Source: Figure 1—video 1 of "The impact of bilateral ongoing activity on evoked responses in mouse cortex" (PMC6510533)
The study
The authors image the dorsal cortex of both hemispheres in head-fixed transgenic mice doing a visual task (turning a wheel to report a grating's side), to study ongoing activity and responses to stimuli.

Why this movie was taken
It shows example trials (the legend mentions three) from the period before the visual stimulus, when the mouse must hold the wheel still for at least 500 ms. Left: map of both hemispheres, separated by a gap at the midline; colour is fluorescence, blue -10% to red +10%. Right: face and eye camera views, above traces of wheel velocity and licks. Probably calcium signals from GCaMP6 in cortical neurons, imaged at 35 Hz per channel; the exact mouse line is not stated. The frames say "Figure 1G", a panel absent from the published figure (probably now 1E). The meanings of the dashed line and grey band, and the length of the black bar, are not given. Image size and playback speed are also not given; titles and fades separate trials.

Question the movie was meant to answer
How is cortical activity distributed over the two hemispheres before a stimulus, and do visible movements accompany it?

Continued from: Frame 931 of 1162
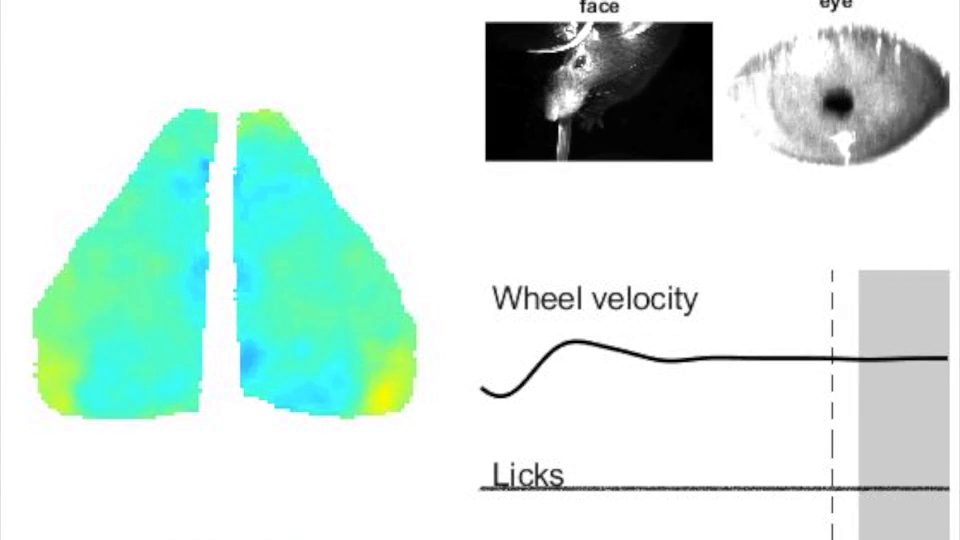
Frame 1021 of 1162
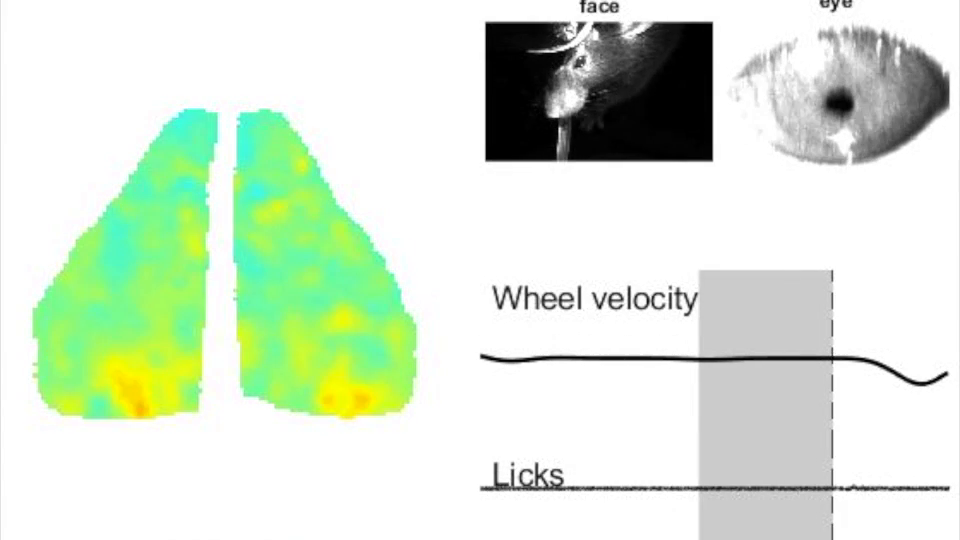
The retrosplenial network produces its strongest and most symmetrical bout so far, squarely in the quiet period and about 0.4 s after the last. Both midline strips first sink to about -4%, then reach or exceed +10% together, with a wider lateral spread in one hemisphere. The bout then collapses in about 0.1 s back to a trough near -5%, slightly deeper on that broader side, and recovers to near baseline. Recruitment from a trough followed by another dip suggests a shared excitatory drive followed by inhibition or withdrawal of input; this is too fast for blood volume, though temporal filtering of the map, if used, could deepen the dips.

As the bout ends, medial frontal foci warm on both sides and then fade. Posterior, probably visual, cortex outlasts them, with foci at about +3 to +5% in both hemispheres.

If the dashed line is the present, the whole bout occurs inside the band with the wheel still, peaking about a quarter of a second before the next deflection. The whiskers are almost motionless as the bout rises and peaks, and move again only as it falls; the pupil continues to narrow. Neither whisking nor arousal therefore readily explains the bout, and its collapse before the deflection makes simple motor preparation less likely. The visual foci remain ambiguous, because no stimulus trace is shown here and in the paper's other movie the grating comes on inside a similar band.

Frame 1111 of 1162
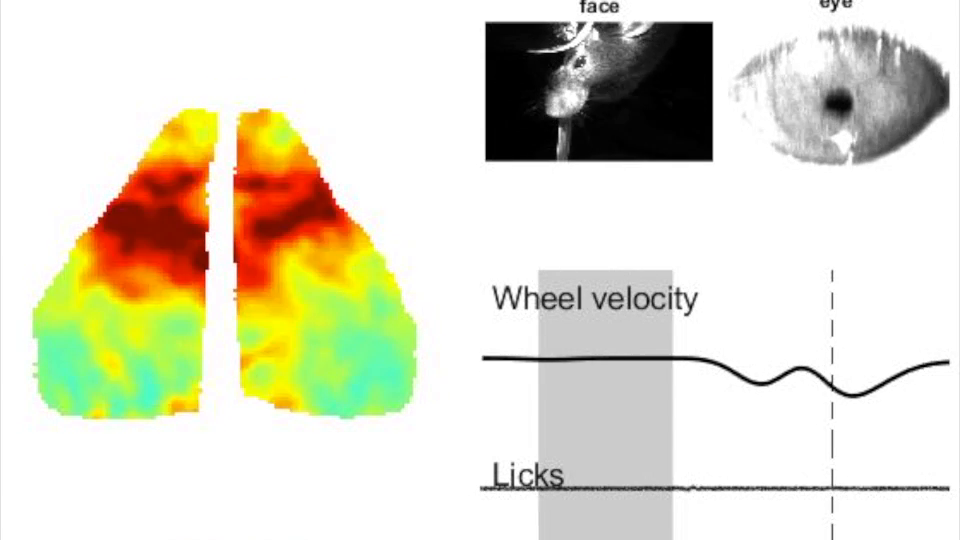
The cortex switches from its waiting state to a movement state, and motor and probably forelimb somatosensory areas fire together in both hemispheres. The visual foci fade first, leaving the map near or slightly below baseline as the band passes. Then, if the dashed line is the present, almost the whole cortex warms within one or two map steps, 30-60 ms, of the first wheel movement. The activity, strongest in frontal and central cortex, condenses into large central domains beyond the map's +10% limit. One hemisphere leads with the larger domain, the other catches up about 50 ms later, and the leader shrinks first as turning continues.

Motor commands and sensory feedback from the limbs could both drive this. The forepaw resting beside the snout draws back until it is almost hidden, and the whiskers move as well, so whole-body and facial movement probably add to the wheel turn. Because calcium lags spiking, firing may have begun before the wheel moved, but no clear ramp precedes it. Posterior visual cortex warms only mildly before sinking back, so no strong one-sided visual response stands out.

Retrosplenial cortex is recruited too: its strips reach about +6 to +7% toward the back and more beside the central domains. That is less than in this trial's quiet bouts but similar to some of last trial's, so retrosplenial activity is not exclusive to waiting. What changes is its partner: here it accompanies a far larger frontal and central activation. The pupil stays small and clear licks are absent.

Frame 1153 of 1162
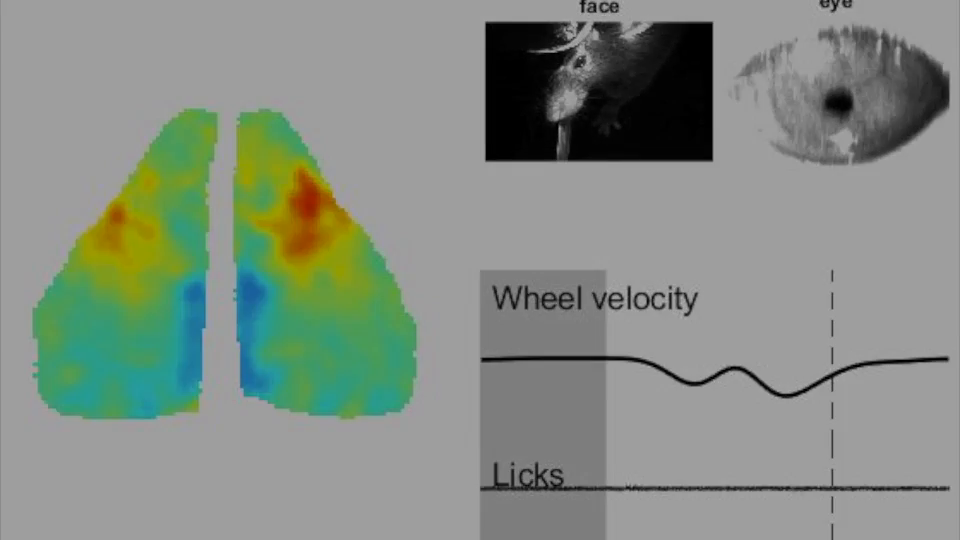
The movement state narrows from a broad bilateral activation to a limb-related one. The central domains shrink, the midline motor areas quieten first, and only lateral foci remain, probably in forelimb motor and somatosensory cortex. These foci then flare again, larger in one hemisphere, and fade. Just as they separate out, the forepaw, hidden behind the snout during the turn, swings back into view, extends, and spreads its digits while the wheel slows past its second velocity peak. Motor output and touch or limb-position feedback probably both drive the flare; in other mice, forelimb proprioception is represented in both sensory and motor cortex (PMC10097678). In mice, forelimb control is mainly contralateral, but these views do not tell which hemisphere serves the visible paw.

As the flare declines, both retrosplenial strips sink to about -4%, resembling the trough that opened this trial after a wheel movement. The sinking begins while the wheel is still turning, so drive probably falls late in the movement rather than after it, although similar troughs arose at rest. The final fade mutes the display but does not hide this dip, which was already present before it began. The pupil stays small and licks are absent.

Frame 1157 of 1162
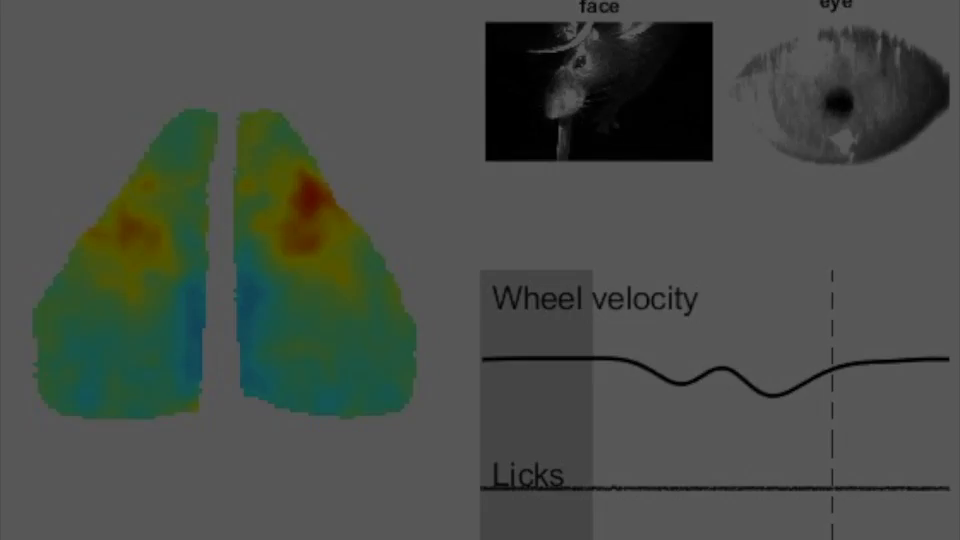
The limb-related activity continues as the wheel slows. In one hemisphere the lateral focus shifts slightly toward the midline and broadens, while in the other the stronger activity stays in two parts, front and back, probably in forelimb motor and somatosensory cortex. If the dashed line is the present, the wheel still turns at about 30% of its peak speed and the forepaw stays extended. Ongoing turning, holding the paw and feedback from both could sustain firing, as could slow calcium decay, though decay alone would not explain the shift in one focus. The whiskers also stand out more beside the snout, so a small whisk may contribute.

The retrosplenial trough seems to become slightly shallower on both sides, suggesting early recovery, but the final fade makes its size uncertain. The map advances by only one step, about 29 ms, so how the trough and foci resolve is not shown. Licks are absent and the pupil stays small.

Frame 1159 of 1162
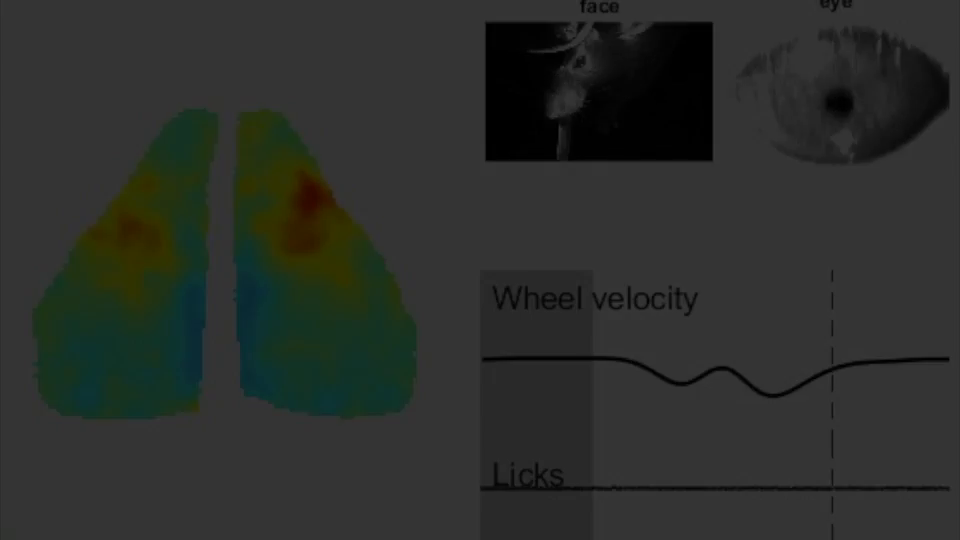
No new cortical activity can be read here: the map and both traces hold at the same moment while the display fades, so the forepaw's disappearance into the dark does not mean the mouse withdrew it.

The held state is still the end of a movement, with lateral, probably forelimb, motor and somatosensory cortex active in both hemispheres and the retrosplenial strips clearly below baseline, so their early recovery remains unproven. If the dashed line is the present, the wheel still turns at about 30% of its peak speed, so ongoing movement could sustain the limb activity directly.

Across the trials followed here, retrosplenial bouts recurred, mostly in both hemispheres, while the wheel was nearly still, whereas turning it engaged motor and somatosensory cortex much more strongly, with retrosplenial cortex joining briefly at the start. That supports internally generated activity during waiting; small movements seen in the face view could contribute to some bouts, but hardly to the strongest, when the whiskers were almost motionless.

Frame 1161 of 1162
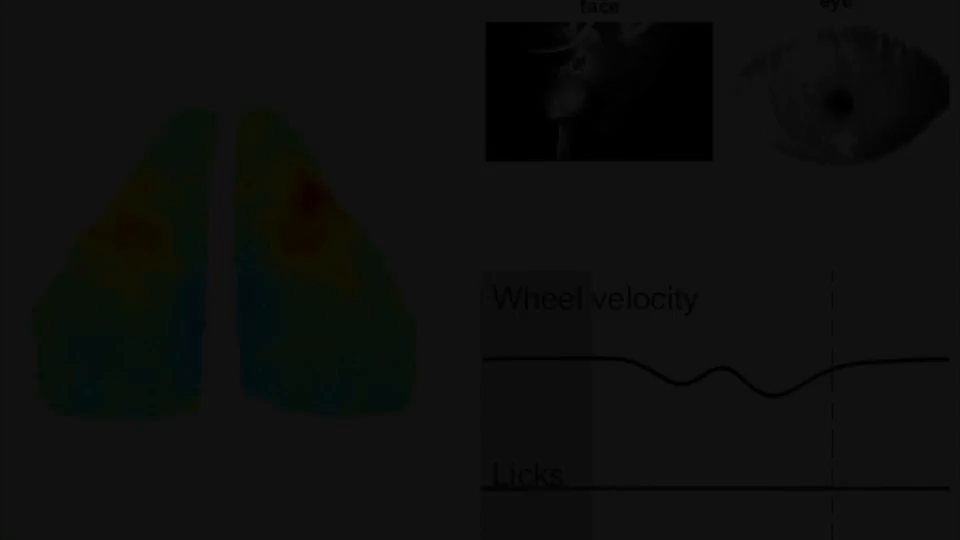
The cortex shows no further change: the map, wheel trace and lick trace are all held at the same moment while the display darkens. The slightly larger low patches in retrosplenial and posterior cortex are coarse rendering of a nearly black frame, not a deepening drop in activity, and the forepaw fading from the face view is not a withdrawal.

The recording therefore stops with the mouse between states. Probable forelimb motor and somatosensory cortex is still active on both sides as the wheel slows, and retrosplenial cortex is still below baseline. Two questions stay open. If the limb foci faded once the wheel stopped, that would tie them to movement and its feedback. If the retrosplenial strips rebounded into another bout, as they did early in this trial, that would suggest that the internally generated waiting pattern returns when movement ends. Neither is shown, and a few example trials cannot establish how reliably one state gives way to the other.

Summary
The dorsal cortex is a network of areas linked across the midline and to the thalamus; fluorescence, probably GCaMP6, reports each area's pooled activity. I followed trials ii and iii by frame number; if each map is one 35 Hz image, a step is about 29 ms and each trial lasts only a little over one second. In trial ii, retrosplenial cortex was active on both sides at 445, and two more bouts followed by about 725. Posterior, probably visual, cortex warmed unevenly between bouts, with the weaker side changing, and medial frontal cortex joined some of them. A broad, weak rise then collapsed, leaving small foci by 769. Trial iii opened with retrosplenial cortex below baseline after a wheel movement (829). Bouts returned between 841 and 931, and a strong, nearly symmetrical one occurred between 931 and 1021. Successive peaks came about 0.3–0.5 s apart. As the wheel turned, motor and probably forelimb somatosensory cortex exceeded +10% on both sides, with weaker retrosplenial recruitment (1111). By 1153–1161 this had narrowed to lateral foci, with retrosplenial cortex again below baseline. Shared drive probably couples the hemispheres, while local excitability unbalances them.

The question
The movie answers this largely, for a few trials. Before the presumed stimulus, activity is patchy, fast and changing. It is strongest in retrosplenial cortex, usually in both hemispheres but unequal in size or timing (445, and the bouts by 635, 725 and 1021). Posterior activity is often lopsided. Most of this occurs with the wheel nearly still, no clear licks and a small pupil. In the strongest bout the whiskers are almost motionless too, moving again only as it falls (931–1021), so visible movement does not explain it. Trial i, before the notes begin, shows the same more strongly: bilateral bouts beyond +10% with a completely flat wheel trace. Wheel turning accompanies a different, mainly frontal and central pattern (1111). The dashed line is probably the present: in the paper's other movie, activity in visual cortex rises soon after the stimulus step crosses it, though ongoing activity is mixed in. Limits remain: the band is undefined, whisking is visible but not traced, the map's filtering and baseline are not given, and three trials cannot establish how common the pattern is.

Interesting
1. Retrosplenial cortex lies below baseline after or late in wheel movement (829, 1153–1161), while limb areas are active in the later case. Movement may withdraw drive from it. Confidence is low, because similar troughs arose at rest (545) and the strips warmed early in the turn (1111). Averaging many wheel onsets and offsets would test this.

2. The bouts form a loose, slow rhythm, two to three per second in these trials and about three to five in trial i, and the strongest rose from a trough of about -4% and fell into another within about 0.1 s (931–1021). In other mice, 3–6 Hz power before a stimulus is greater when the pupil is small and before misses (PMC7758730), and 5 Hz oscillations occur together in visual and retrosplenial cortex (PMC12894671). I am fairly sure of the sequence but not of the cause. Blood volume, which lags firing by about a second (PMC7758068), is too slow, but filtering could deepen the dips. Recording spikes in retrosplenial cortex and its thalamic inputs would separate these.

3. Posterior cortex dips on one side without its partner, and the dipping side switches (453, twice by 635, 725). Visual areas may therefore be gated separately in each hemisphere. Confidence is moderate for the asymmetry and low for its function. Relating pre-stimulus imbalance to detection of left and right gratings, then silencing one side's thalamic input, would test it.

